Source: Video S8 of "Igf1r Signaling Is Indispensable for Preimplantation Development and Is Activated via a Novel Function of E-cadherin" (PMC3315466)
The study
The authors use mouse embryos in which the E-cadherin (Cdh1) gene is replaced by N-cadherin or by E-/N-cadherin chimeras, and ask what E-cadherin does during preimplantation development. They also culture embryos with growth factors or inhibitors. Earlier work reported that untreated N-cad ki/ki embryos, with N-cadherin in place of E-cadherin on both alleles, do not form a proper trophectoderm (the outer cell layer of the blastocyst).

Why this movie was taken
To follow an N-cad ki/ki embryo (red label, left) and a +/+ control littermate (green label, right), isolated at E2.5 and cultured with 100 ng/ml Igf1 (insulin-like growth factor I). Transmitted light, single view, no fluorescent marker; other embryos, partly in view, are unlabelled. Images every 15 min for 24 h; no clock or scale bar is visible in the frames seen. Treatment is known from the caption and file order, not from a label; Video S4 shows the same genotype in a different compound.

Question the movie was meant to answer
How do N-cad ki/ki and control embryos develop over a day of culture with added Igf1?

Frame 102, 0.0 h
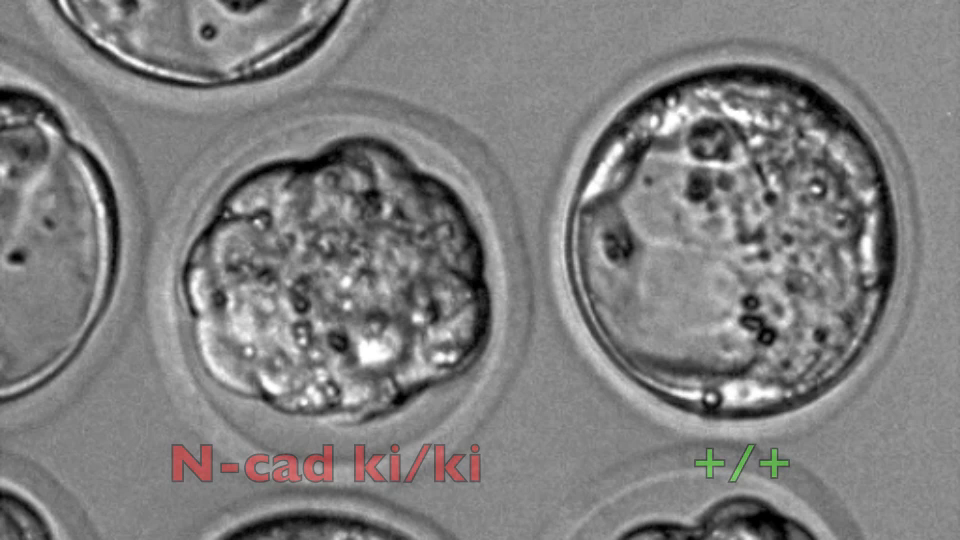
A preimplantation mouse embryo inside its zona pellucida is sorting itself into an outer epithelium, the trophectoderm, and an inner cell mass. Normally, E-cadherin holds the blastomeres together at compaction and supports polarity and tight junctions in the outer cells. Those cells then pump Na+ inward through the Na+/K+-ATPase, water follows, and the sealed layer traps fluid as the blastocoel, so a stable cavity is a functional readout of a working trophectoderm. In the N-cad ki/ki embryo, N-cadherin must supply the adhesion. Adding Igf1, a survival and growth signal, probes whether growth factor input can make up for something E-cadherin does beyond adhesion.

The two embryos start in different states. The control is already a blastocyst: a thin, smooth outer layer is stretched close to the zona around a large clear cavity, with granular cells massed on one side, probably including the inner cell mass. Because E2.5 embryos are normally at the 8-cell to morula stage, filming probably began after some time in culture. The N-cad ki/ki embryo remains a solid, morula-like cluster. Its cells cohere, so N-cadherin evidently provides adhesion, but they bulge individually at the surface and enclose no clear cavity. This frame alone cannot distinguish delay from failure.

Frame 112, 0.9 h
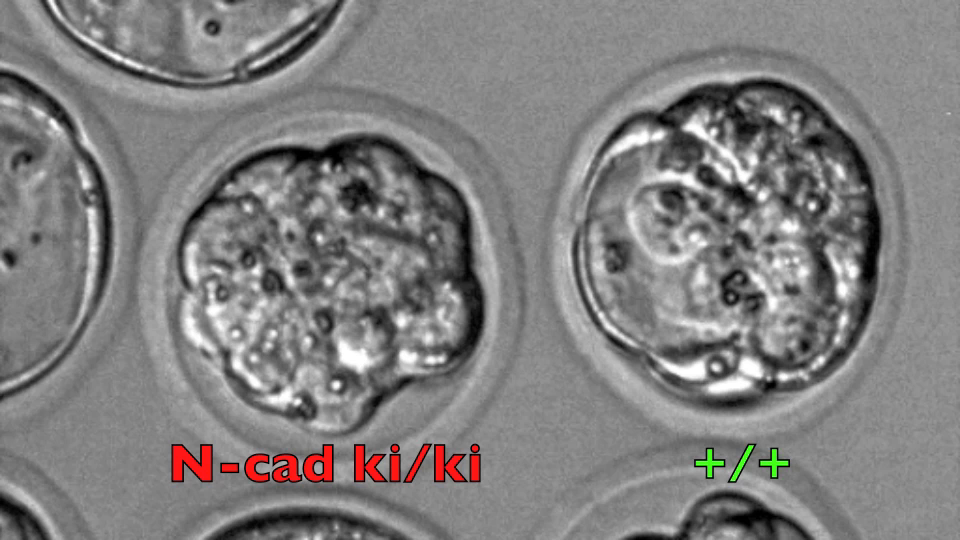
The control's trophectoderm has lost some of its fluid, and the blastocyst has partly collapsed. It stays distended at first, then shrinks abruptly between successive images, too fast for a gradual failure of pumping alone. A brief leak through the outer cells' junctions is more likely: as cavity pressure drops, the stretched cells recoil and thicken. The outer layer now pulls away from the zona in places and bulges as rounded cells, while inner cells crowd into a smaller cavity. Healthy cultured blastocysts often collapse and refill, sometimes when pressure or a dividing outer cell strains the junctions. The cause is not visible here, so re-expansion will be the test of whether the epithelium can reseal.

The N-cad ki/ki embryo has no comparable cavity to lose. Its surface cells shift and bulge more separately, one protruding toward the zona, but the cluster holds together. N-cadherin therefore still supports cohesion, with no sign yet of a sealed, fluid-trapping epithelium under Igf1.

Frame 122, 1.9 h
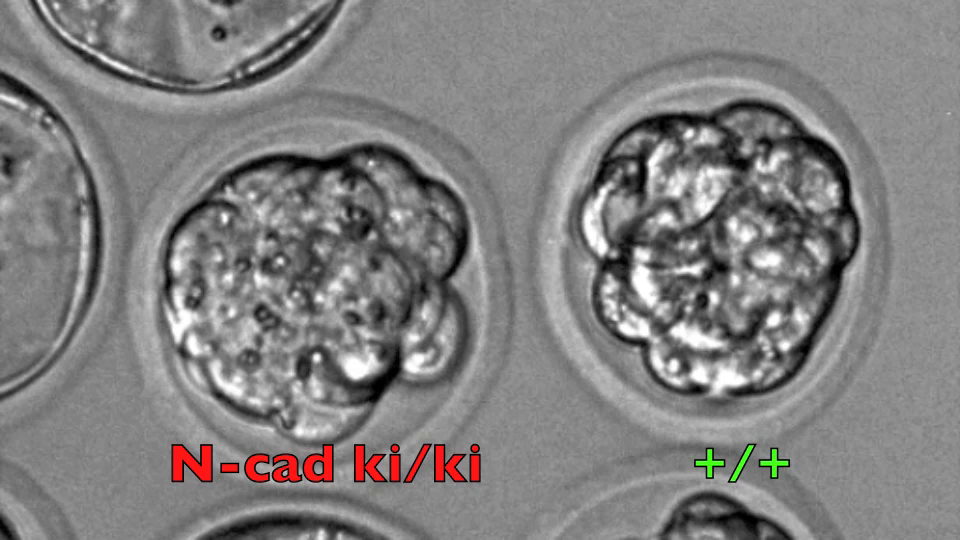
The control's blastocyst collapses almost completely. The remaining clear cavity disappears between two successive images near 1.4 h, leaving a compact cluster about one-sixth narrower than at the start, roughly 40% less volume if it is near-spherical, and separated from the zona around most of its edge. It tightens no further by 1.9 h. Loss this fast still fits fluid escaping through a junctional leak, probably driven by cavity pressure and cortical actomyosin tension as the stretched trophectoderm recoils. The outer cells are now thick and domed but remain attached to their neighbours, so E-cadherin adhesion evidently persists although the epithelium no longer holds a clear cavity. Definite refilling is not yet visible.

The N-cad ki/ki embryo remodels more gradually. Several cells on the side facing the control round up behind deepening clefts, one nearly separate in outline, while the rest forms a smoother, broader granular mass. Local contraction, division or weaker contacts could cause this; no division is resolved. No distinct cavity is visible. With both embryos now solid, shape alone no longer separates them; the control's prior cavity does.

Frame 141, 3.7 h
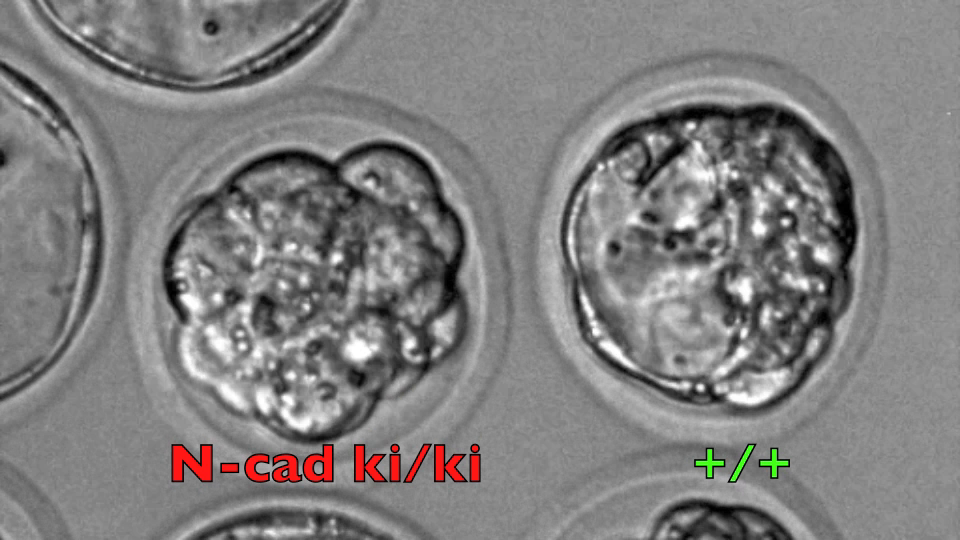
The control's trophectoderm has resealed and is pumping again, so the collapse was a reversible leak rather than failure of the epithelium. Clear fluid first reappears as two bulging pockets on the side facing the mutant, separated by an infolded cell border. That fold then smooths out and the pockets come to look like one cavity, either because separate spaces merged or because a single indented cavity inflated. Na+-driven water entry behind closed tight junctions would raise the pressure, stretching the domed outer cells there back into a thin sheet close to the zona. Granular cells gather on the opposite side. Refilling is gradual and incomplete: over several images the embryo wins back only about a third of the diameter it lost within two, as expected of pumping against leakage.

The N-cad ki/ki embryo traps no visible fluid. Its smoother mass becomes lobed late in the interval, while the nearly separate cell draws back against the cluster. Contacts are therefore being remodelled, perhaps through cortical contraction, but Igf1 has not yet yielded a working trophectoderm.

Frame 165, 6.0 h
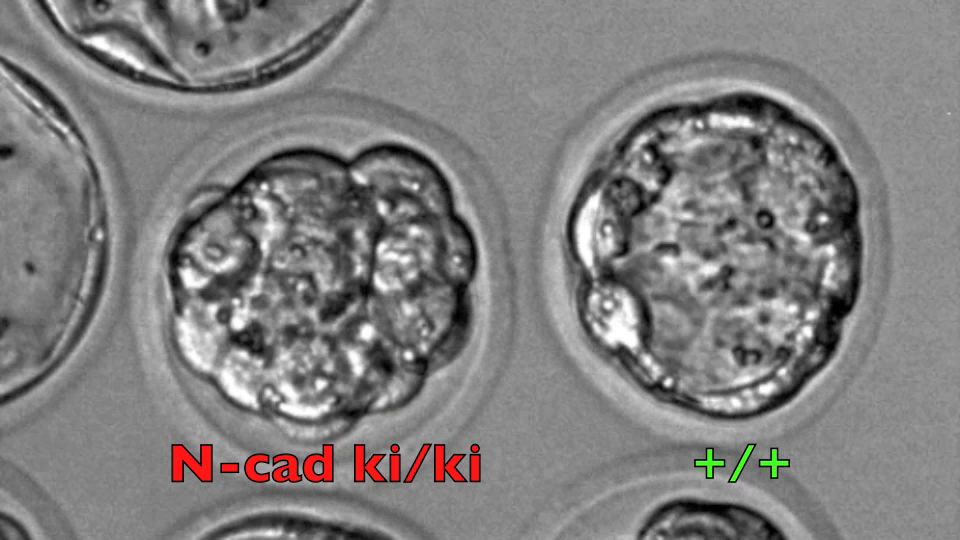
The control's outer cells flatten around a blastocoel that now spans most of the embryo. The thick granular cells opposite the first pockets spread, until by 6.0 h they form a thin rim around clear fluid. The embryo gains almost no diameter meanwhile, so cell flattening and rearrangement probably make most of the room, with little net fluid gain, although some rotation could add to the change. Specks across the cavity are probably granules or droplets in wall cells above or below focus. Facing the mutant, a dark-edged rounded body becomes distinct against the inner wall from about 4.2 h and stays; it could be an inner cell, a fragment or a rounded wall cell. From about 4.8 h two thick cells also bulge inward beside it; they could be rounding to divide, locally contracting, or inner cells turned into view. No division is resolved, and the inner cell mass cannot be placed confidently. The seal holds despite this reshaping.

The N-cad ki/ki cells gradually adjust their contacts: one border facing the control sharpens into a long groove, and a rounded cell or vacuole becomes distinct on the far side. The cluster remains cohesive but lobed, with no shared, expanding cavity, so Igf1 has not yet visibly restored trophectoderm function.

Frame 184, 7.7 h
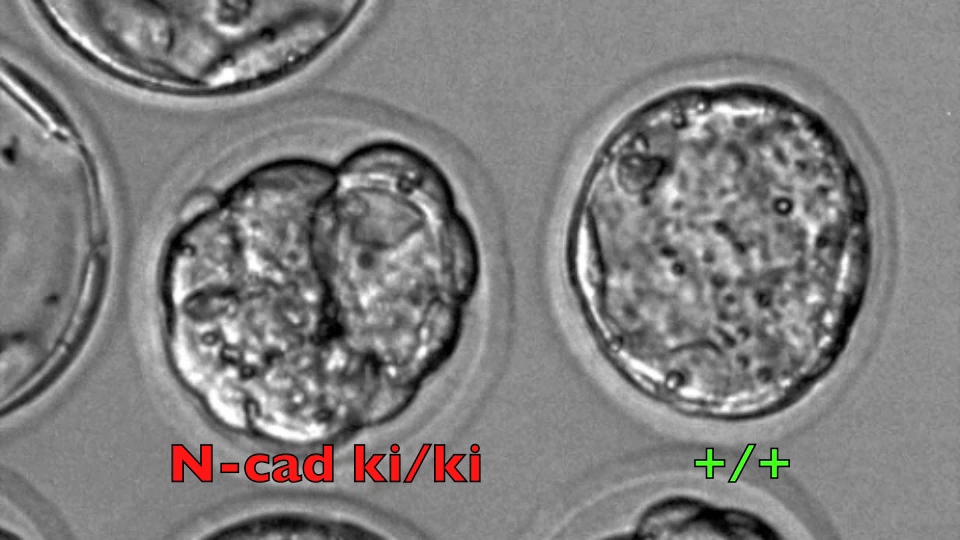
The control's trophectoderm keeps its seal and tightens into a smoother, more evenly stretched wall. The two cells bulging inward on the side facing the mutant flatten abruptly between 6.2 and 6.5 h, and one persists as a thin lens in the wall. This fits rounded or contracted outer cells being drawn out again by cavity pressure; rotation or a focus shift could contribute. By 7.7 h the embryo is about 4% wider and its outer layer lies closer to the zona, so pumping again exceeds leakage. A small rounded body remains against the inner wall, too small to be identified as the inner cell mass.

The N-cad ki/ki embryo changes more than before. Its groove becomes a continuous boundary by 6.9 h, then bows away from the control as the lobe on the control's side becomes smoother and rounder, with a clearer patch beneath thin outer cells from 7.3 h. The whole embryo begins to widen at the same time, by nearly 4%, which favours local fluid uptake; a large vacuole could look similar. The remaining cells stay solid and granular, so no embryo-wide blastocoel has formed; whether the patch expands will be informative.

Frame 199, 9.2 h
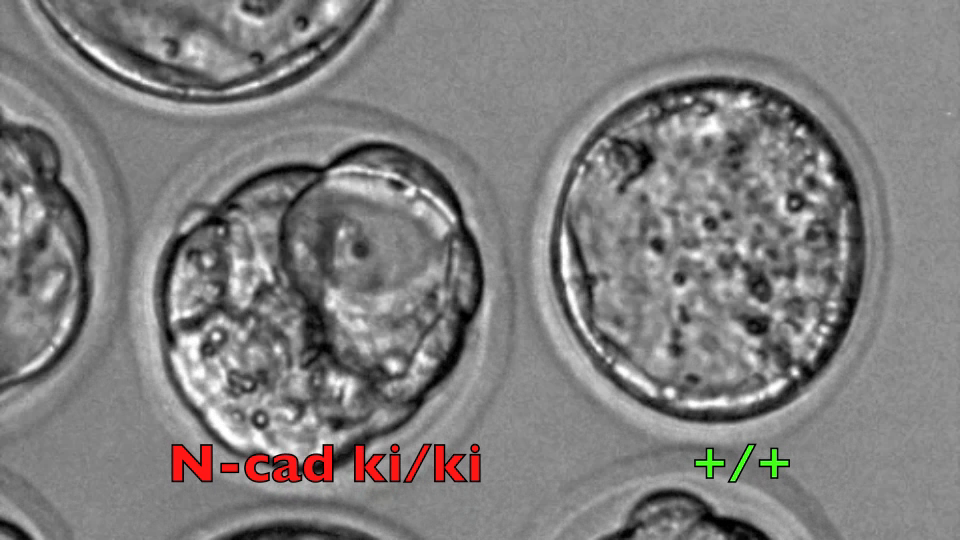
The N-cad ki/ki embryo is now probably accumulating fluid locally. The clear patch facing the control grows stepwise into a large, smooth-edged compartment, its inner boundary bowing farther into the granular mass while thin outer cells arch over it. Sustained rounding and enlargement favour swelling over a mere change in focus. If the space is extracellular, some N-cadherin-joined cells must be pumping ions and holding a partial seal. A swollen cell or giant vacuole could look similar, and the lower part of this lobe remains granular. The other cells stay packed and lobed, with one cleft sharpening, so no embryo-wide blastocoel has formed. Without an untreated mutant here, the swelling cannot be credited to Igf1.

The control's trophectoderm keeps its seal, becoming rounder and slightly larger against the zona, consistent with continued net fluid entry. The lens-shaped wall cell and small inner body persist. An unlabelled neighbour thickens and then partly collapses by 9.2 h, so leakage is not peculiar to the control embryo.

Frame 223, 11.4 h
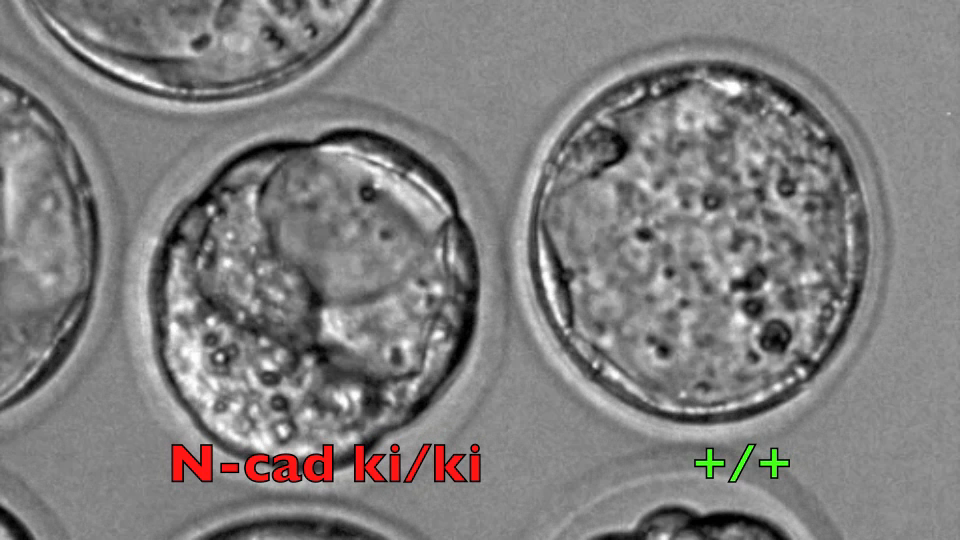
The N-cad ki/ki embryo keeps its clear compartment, so if it is a fluid space, some N-cadherin-joined cells are maintaining a local seal. The compartment enlarges modestly. By 11.4 h a sharp curved border separates it from the granular cytoplasm or cells below, so a giant vacuole or swollen cell remains possible. The larger change is in the solid part: mainly between 10.7 and 11.1 h, the jumbled cells beside the compartment give way to a rounded granular lobe, set off by a long curved cleft. The outer surface also becomes smoother and rounder. Sliding, contraction or rotation of cells could explain this; no division is resolved. The cells thus remodel their contacts without opening an embryo-wide blastocoel.

The control's trophectoderm stays sealed as the blastocyst slowly enlarges within its zona, consistent with continued pumping. The small inner body flattens against the wall, still unidentified. The unlabelled neighbour that partly collapsed regains a smooth, distended wall by about 10.7 h, another reversible leak.

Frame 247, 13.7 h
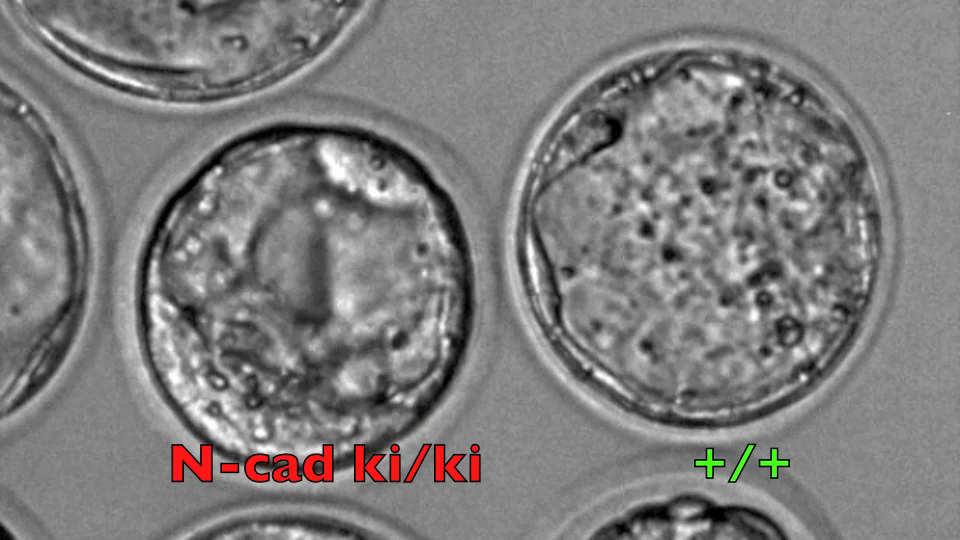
The N-cad ki/ki embryo is smoothing its outer surface and still taking up fluid while its interior reorganises. The notch between outer cells becomes shallow and is gone by 13.7 h, so N-cadherin-joined cells seem to be spreading or being pushed into a more continuous outer layer. The clear compartment persists and broadens modestly to 13.3 h as the granular lobe beside it loses its sharp outline. By 13.7 h, however, a dark border crosses the compartment, and a thick granular cell or cell group, first evident at 13.3 h, lies between it and the surface. The embryo as a whole keeps widening, by about 3–4%, which argues against a leak like the control's collapse and for continued net fluid entry. Cells folding into the space, fluid redistribution, or rotation could explain the internal change; a single expanding blastocoel is still not evident, and the compartment's identity remains uncertain.

The control's trophectoderm remains sealed and the blastocyst enlarges further, consistent with pumping outpacing leakage. Its small inner body lengthens along the wall but stays attached.

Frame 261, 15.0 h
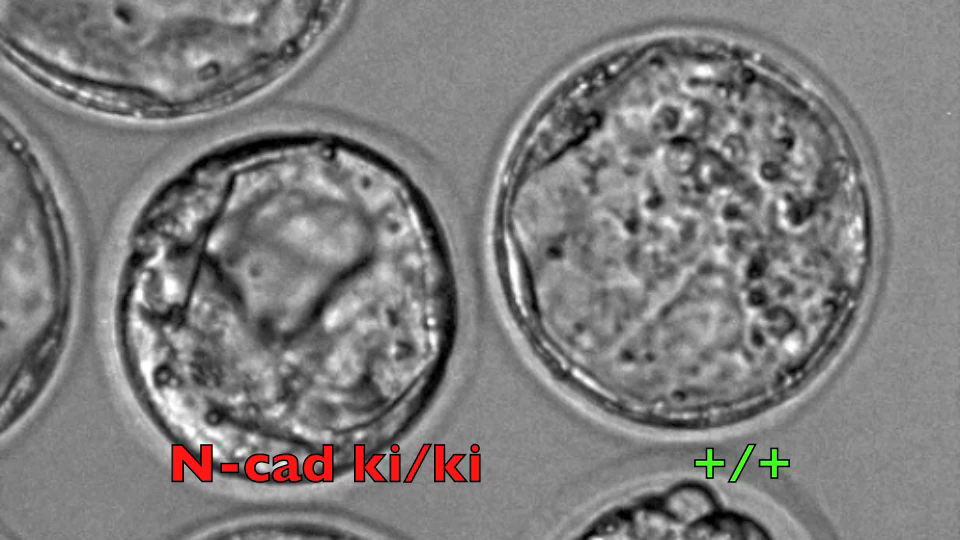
The N-cad ki/ki embryo probably consolidates its fluid into one larger internal space. The dark border that crossed the clear compartment softens by 14.6 h and is gone by 15.0 h, when a single central space tapers to a point between granular cells. Its angular outline, fitted between several cells, favours extracellular fluid over one giant vacuole, which would normally round up. Merging pockets or a retracting cell fold would explain the change, but rotation or a focus shift could also remove the border from view. Meanwhile the thick cell or cell group on the side facing the control thins and disappears, while a long, straight border forms on the opposite flank, suggesting outer cells under tension. The embryo keeps its size, so no large leak is evident. Much of it remains granular, and a blastocoel under a thin trophectoderm like the control's is still not established.

The control's trophectoderm stays sealed as the blastocyst enlarges slightly. Its inner body flattens further, and fine lines, probably wall-cell borders, become visible across the cavity.

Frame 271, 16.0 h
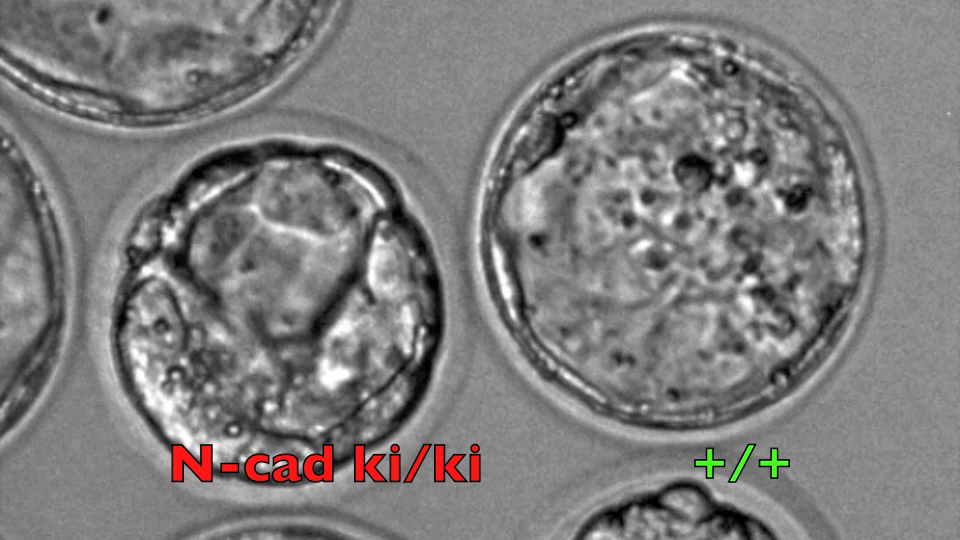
The N-cad ki/ki embryo's outer cells now seem to recoil around a fluid space that mostly persists. The straight border on the flank away from the control gives way to a curved fold by 15.5 h. By 16.0 h the smooth surface is scalloped into domed cells, with a wider gap to the zona beside the compartment. The embryo narrows by about 2%, which suggests a small leak and falling pressure, though cortical contraction or rotation could contribute; unlike the control's earlier collapse, the space does not empty. Fine borders now meet in a Y across the compartment. These are probably junctions between cells lying over or under the fluid, which would fit a multicellular wall, but cells folding in or partitions between pockets are also possible. A partial seal among N-cadherin-joined cells is plausible; a mature trophectoderm is not established.

The control's trophectoderm stays sealed and the blastocyst widens slightly. Its flattened inner body draws up into a thicker knob by 16.0 h, perhaps contracting or turning, and from 15.5 h a separate dark, rounded body stands out across the cavity; it could be a cell fragment or a droplet in a wall cell, and neither change costs visible fluid.

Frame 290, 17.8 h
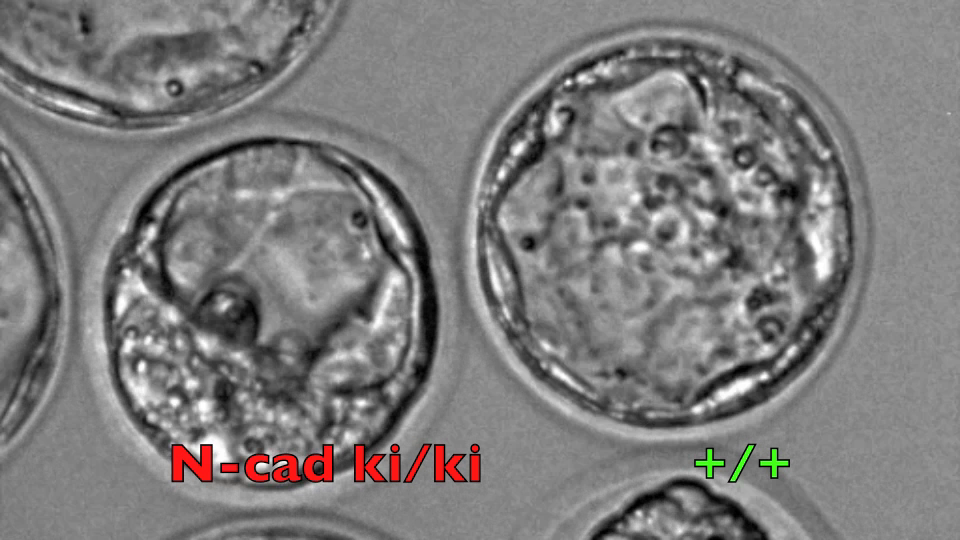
The N-cad ki/ki embryo recovers from its slight recoil and now looks blastocyst-like: thin outer cells arch over a wider fluid space, with granular cells massed on the opposite side. The domed surface beside the space smooths out by about 16.9 h, and the space then broadens, so fluid entry probably again exceeds leakage. Fine borders still cross it, shifting into polygonal outlines, which strengthens the case for a multicellular wall around extracellular fluid. N-cadherin-joined cells thus seem able to hold at least a partial seal, though mature trophectoderm identity and any Igf1 effect remain untested.

A dark, rounded body appears on the cavity floor between 17.5 and 17.8 h. A similar rough body sits in the granular mass at 17.5 h, so a dying cell may have been expelled, but division or rotation is possible.

The control stays distended until 17.5 h, then shrinks slightly as several wall cells thicken inward, perhaps the start of another leak.

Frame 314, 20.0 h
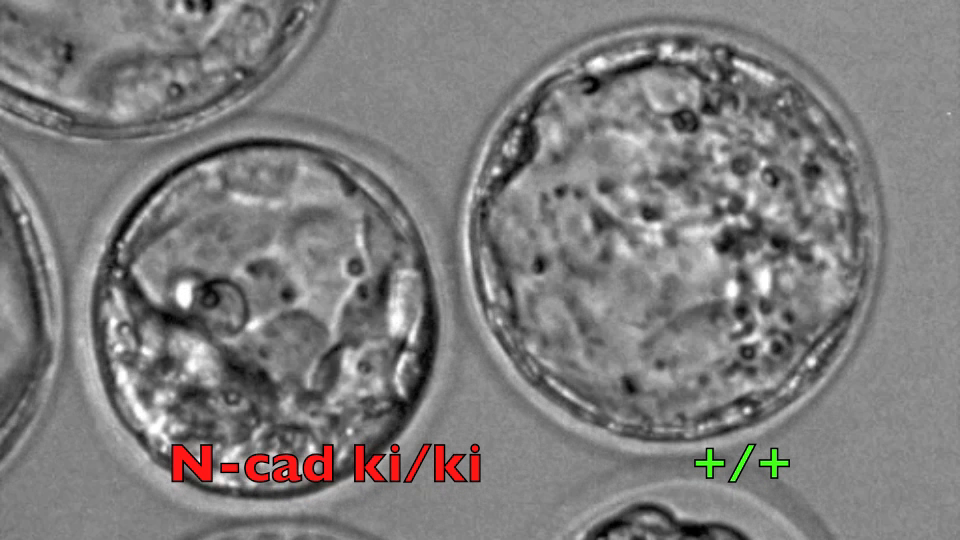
The N-cad ki/ki embryo keeps inflating, so fluid entry probably still exceeds leakage. The embryo widens by about 3%, its last shoulders smooth against the zona, and the cavity broadens over the granular mass. Fine borders extend into a polygonal network and shift as the space widens, as expected if thin wall cells are being stretched and rearranged above or below the fluid. From about 19.6 h a pale, smooth dome overlaps the cavity floor; it may be a cell or bleb bulging from the granular mass, or a wall cell out of focus, and no division is resolved. N-cadherin-joined cells therefore sustain a working, at least partial, seal. Whether they are true trophectoderm, or owe this to Igf1, remains untested.

The rounded body appears to lift off the cavity floor by about 19.1 h, without visibly dividing or rejoining the cells, and a bright refractile piece now lies against it. By 20.0 h it is a pale-edged sphere around a dark granule. This favours a dying, expelled cell or fragment, perhaps swelling or lysing, though rotation and focus could alter its look.

The control's slight shrinkage at 17.8 h did not become a collapse: its thickened wall cells flatten again and the blastocyst enlarges, so any leak was minor and soon outpaced by pumping.

